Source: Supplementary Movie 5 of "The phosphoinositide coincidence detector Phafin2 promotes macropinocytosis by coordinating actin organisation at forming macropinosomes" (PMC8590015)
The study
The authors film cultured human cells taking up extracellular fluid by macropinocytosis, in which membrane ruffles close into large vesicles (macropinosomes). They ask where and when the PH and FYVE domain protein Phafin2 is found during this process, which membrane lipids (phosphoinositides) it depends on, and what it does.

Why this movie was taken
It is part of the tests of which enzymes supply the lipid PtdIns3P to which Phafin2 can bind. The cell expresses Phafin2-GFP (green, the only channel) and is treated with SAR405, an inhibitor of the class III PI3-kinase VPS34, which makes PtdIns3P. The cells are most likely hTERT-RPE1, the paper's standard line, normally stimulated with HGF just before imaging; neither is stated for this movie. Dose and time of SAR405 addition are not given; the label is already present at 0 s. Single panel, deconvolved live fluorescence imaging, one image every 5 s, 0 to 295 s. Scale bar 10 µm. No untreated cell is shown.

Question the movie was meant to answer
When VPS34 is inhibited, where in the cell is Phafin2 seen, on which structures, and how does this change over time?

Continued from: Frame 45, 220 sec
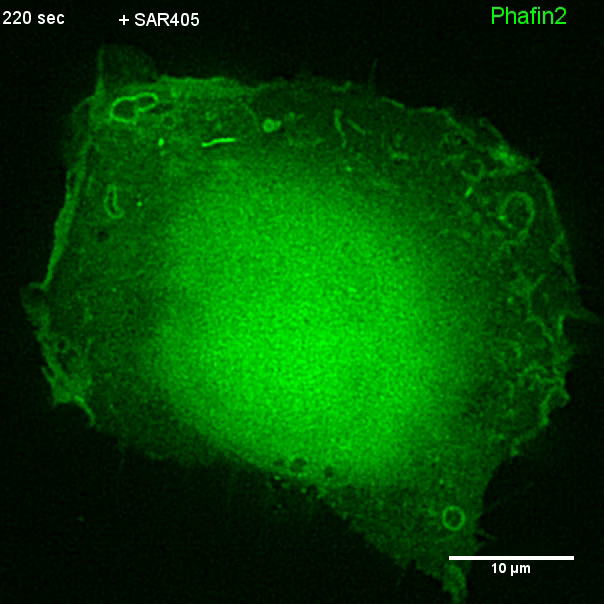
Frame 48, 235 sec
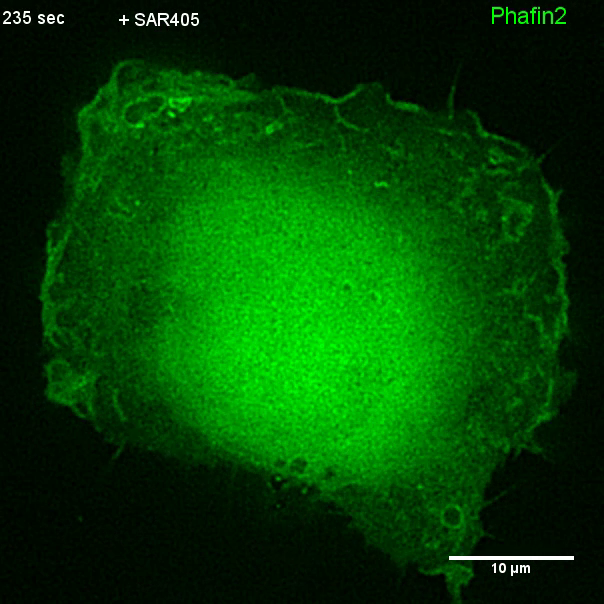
The paired macropinosome now behaves as one compartment while releasing Phafin2, with fresh loading beside it. Its rim is bright until 225 s, then dims by 230 s, about 25 s after it became distinct. The waist relaxes into a smoother oval about 3 µm long by 235 s, which supports fusion or unfolding into one vesicle. A compact Phafin2 spot stays on its rim from 225 s, perhaps a membrane fold or small domain, and does not detach.

Next to it, a crumpled patch appears at 230 s and brightens by 235 s, probably a newly closed, still squeezed macropinosome. Brightening beside a dimming neighbour argues against focus alone, so early recruitment continues under SAR405.

The isolated rod fades after 225 s and is gone by 235 s without opening into a ring, so its identity remains open. The older slender vesicle bends into two lobes, then leaves only faint arcs, fitting release or tilt. Across the cell, the 3 µm ring dents inward and crumples, while the tail macropinosome remains ringed after about 155 s.

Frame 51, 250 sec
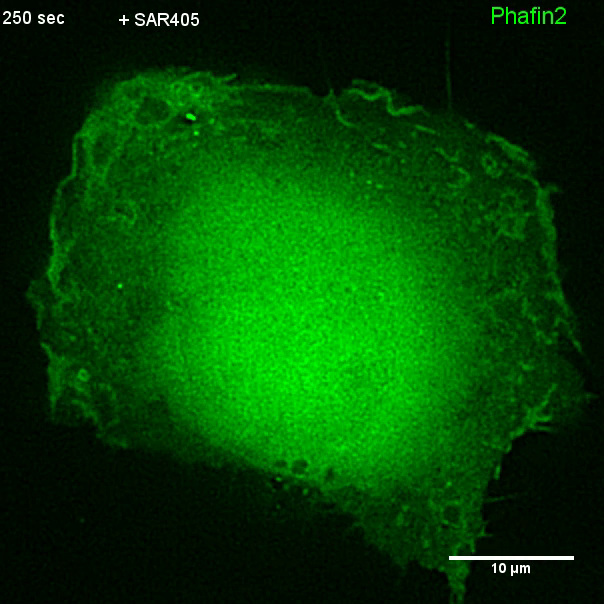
Phafin2 finishes leaving the large paired macropinosome, and the vesicle survives. Its rim is still outlined at 240 s and faint by 245 s, and by 250 s only a dark lumen about 2.5 µm wide remains, arguing against rupture or fusion back with the surface. The long-lived tail macropinosome follows: its ring is clear at 240 s, then fades to a weak outline around an intact lumen, after about 165 s. Both end in the same rimless state, probably by lipid turnover, though at very different ages.

The crumpled patch beside the pair forms a small ring at 240 s, then only a bright compact spot remains from 245 s. It may have shrunk or fragmented, so calling it a newly closed macropinosome is less secure.

A ring about 1 µm wide stands out at 250 s at the lower side margin, probably a new macropinosome recruiting Phafin2 despite SAR405, and small outlines under the opposite ruffled margin have been visible since 240 s. Loops along the upper margin are continuous with ruffles and are more likely folds. The slender vesicle's irregular rim returns at 245 s, favouring tilt over release.

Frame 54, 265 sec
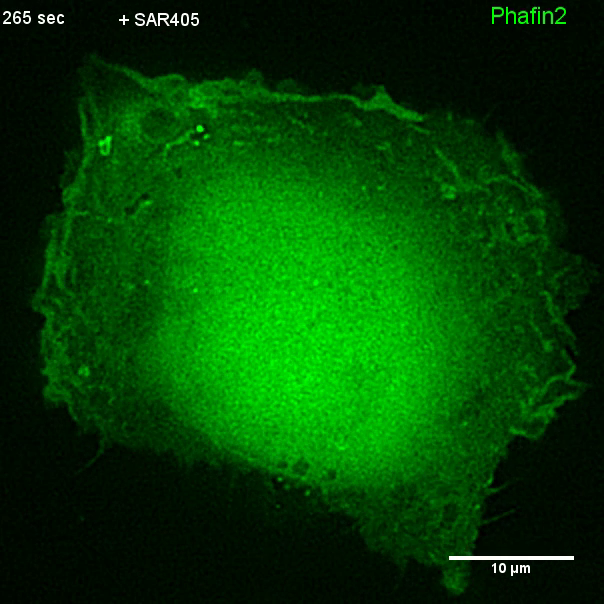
Phafin2 loads onto another membrane in the ruffled corner, so early recruitment still recurs under SAR405. Just inside the margin a crumpled patch appears at 260 s and by 265 s is a bright, folded outline about 1 by 1.5 µm, probably a newly closed macropinosome still squeezed by cortical actin. The large paired macropinosome nearby stays a rimless dark lumen, and the tail vesicle also regains no clear rim, so their release holds for this interval.

Beside the persistent compact spot, a thin bent process about 3 µm long appears at 255 s, is sharpest at 260 s and then weakens. It could be a tubule drawn from a small vesicle or a flattened membrane seen edge-on; no detachment is visible.

The slender vesicle changes from an irregular rim to an arc, then by 265 s to a short rod flanked by two small dark lumens. It has probably folded or divided rather than simply collapsed, with Phafin2 kept where the membranes meet. The small ring at the lower side margin compacts and brightens before dimming.

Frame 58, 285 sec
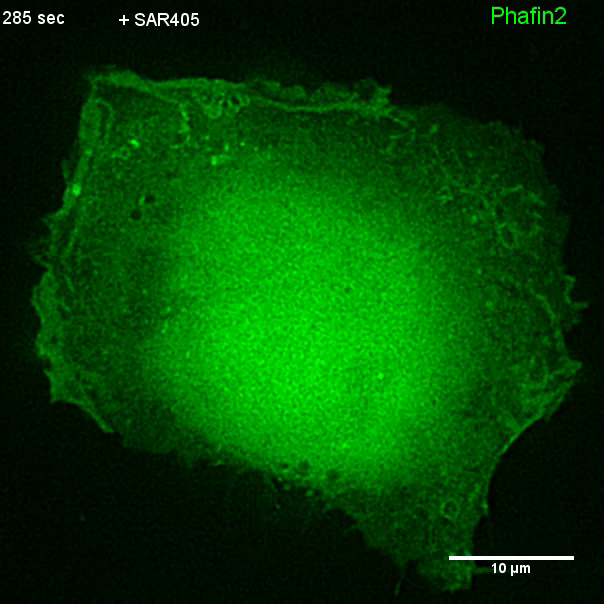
Phafin2 is loading onto a whole cluster of small compartments beneath the upper ruffle, so early recruitment persists under SAR405 to near the end of the movie. Crumpled rims at 270 s resolve into rings under 1 µm across by 275 s, and several crowd together by 285 s, probably new macropinosomes or one large folded cup. The crumpled macropinosome near the side margin smooths into a slender oval, and by 285 s a fainter round ring lies about 1 µm inward, probably the same vesicle.

The large rimless macropinosome keeps its lumen to 280 s, flanked by Phafin2-bearing strands, then is lost from view; collapse, fusion or departure from the plane are all possible. It stayed without Phafin2 for about 30 s. The bent process shortens and breaks up into spots, which could be tubule fission, although no detachment is resolved.

The two small dark lumens left by the slender vesicle remain, with a Phafin2 point beside them but no rim. The tail macropinosome, rimless for about 25 s, regains a small, bright ring at 285 s. Rebinding, refocusing or a folding, shrinking membrane would all fit, and its rimless state was not a secure endpoint.

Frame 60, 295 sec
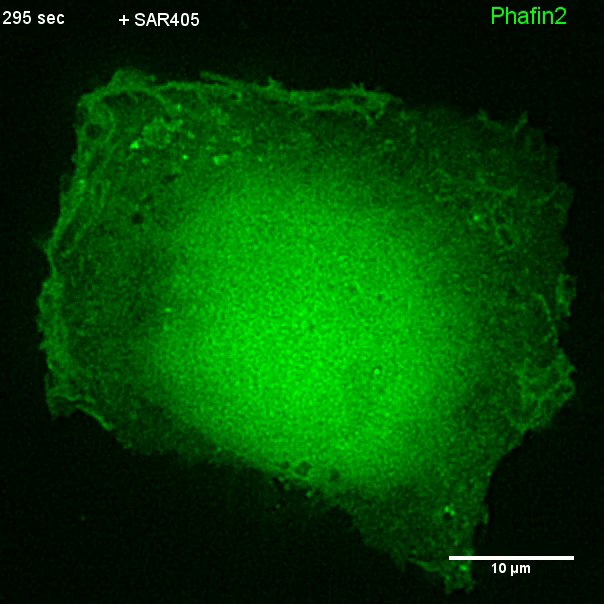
Phafin2 is still marking membranes when the movie ends. In the ruffled corner, faint arcs at 290 s gather by 295 s into a crumpled outline 2 to 3 µm wide beside a compact spot. It lies within about 1 µm of where the large rimless macropinosome was last seen, so it may be that vesicle crumpling and regaining Phafin2 rather than a new one. The ring cluster beneath the upper ruffle breaks up by 290 s; this nearly simultaneous loss makes one collapsing folded cup likelier, though defocus remains possible.

The tail ring crumples by 290 s, then leaves two bright spots beside a small dark lumen, so the vesicle has probably collapsed. As with the oval and the round macropinosome earlier, Phafin2 returned just before shrinkage.

Across the movie, early, usually transient binding near ruffles recurs under SAR405, so it probably does not need acute VPS34 activity, if inhibition was effective. Clear Phafin2-coated vesicles stay scarce deeper inside. In an untreated cell of the same study, Phafin2 returns to a macropinosome within about 45 s of leaving it and stays for at least 3 min; no such stable return is seen here, which fits loss of the VPS34-dependent endosomal phase.

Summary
Macropinocytosis turns actin-driven ruffles into fluid-filled vesicles whose membrane lipids change as they mature, and Phafin2 reads those lipids. Ruffling continued throughout under SAR405, and Phafin2 repeatedly came onto vesicles near the margin, with most of the rest apparently cytosolic. At 0 s it ringed two probable young macropinosomes. The round one lost its rim by 35–40 s but left a dark lumen, so Phafin2 probably dissociated from a surviving vesicle. New rings followed at 15–25 s, 50–70 s, in the tail from 80 s, and in a cluster along the side margin from 120 to 165 s. Many began crumpled and several rounded while still bound. Two vesicles loaded together at 205 s, apparently merged by 220 s and were rimless by 250 s. Binding often lasted about 25–40 s, but the tail vesicle kept a ring of varying strength for about 165 s. Some rimless vesicles briefly regained Phafin2 and then shrank (50–75, 75–85 and 285–295 s). A crumpled outline was forming at 295 s. Focus drift limits exact times.

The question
With SAR405 present, Phafin2 is seen on crumpled and round rings, probably new macropinosomes just inside ruffled margins (0, 70, 140 and 220 s), on compact spots and rods near them, and weakly along ruffles, where folded membrane may explain the signal. Binding is usually transient and recurs on new vesicles; the 0–40 s and 205–250 s sequences show loading or loss best. Early binding therefore probably does not need acute VPS34 activity, if inhibition was effective. Few distinct Phafin2 rings appear deeper inside. In untreated cells of the same study, inner vesicles carry lasting Phafin2 rings, and a macropinosome that loses Phafin2 regains it within about 45 s and keeps it for at least 3 min. Earlier work reports the same two phases, and that SAR405 rapidly removes Phafin2 from early, endosome-like macropinosomes [PMC8325962]. Here vesicles that lost Phafin2 mostly stayed bare or regained it only briefly, which fits the authors' reading that the first phase is VPS34-independent and the second is lost. The tail vesicle is the main exception. The movie has no endosome marker or PtdIns3P probe, and the early lipid source remains unknown.

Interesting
First, binding time varies several-fold within one cell. The tail vesicle outlasted most others, and its rim weakened at 145–160 s before strengthening again to about 220 s. Local lipid turnover, residual VPS34 activity, or changes of shape and focus could explain this. I am fairly sure of the difference, less of its cause. Tracking in 3D with PtdIns3P and PtdIns(3,4)P2 probes, with and without SAR405, would test it.

Second, several vesicles are crumpled when Phafin2 arrives and later become round (120–140 s). Cortical actin may squeeze them, with Phafin2 perhaps linked to its release, although the tail vesicle shows that binding does not require crumpling at the start. I am moderately sure of the pattern. Imaging actin alongside Phafin2, then removing Phafin2, would test the link.

Third, three vesicles shed Phafin2, regained it and then shrank to hooks, crescents or spots: the oval beside the heart-shaped vesicle, the round macropinosome and the tail vesicle. Failed maturation without VPS34 could make them collapse, but a ring also flattens to a rod and spots in an untreated cell of the same study, so SAR405 need not be the cause. Refocusing and folding membrane could mimic the return, so I am moderately sure of the shrinkage and less sure of rebinding. Following a fluid dye and a membrane marker through loss and return, with and without SAR405, would test it. Dark lumens beside the thick cell body, present from the start and mostly rimless, may be older macropinosomes stalled before the endosomal phase, though one was ringed briefly around 125–150 s.

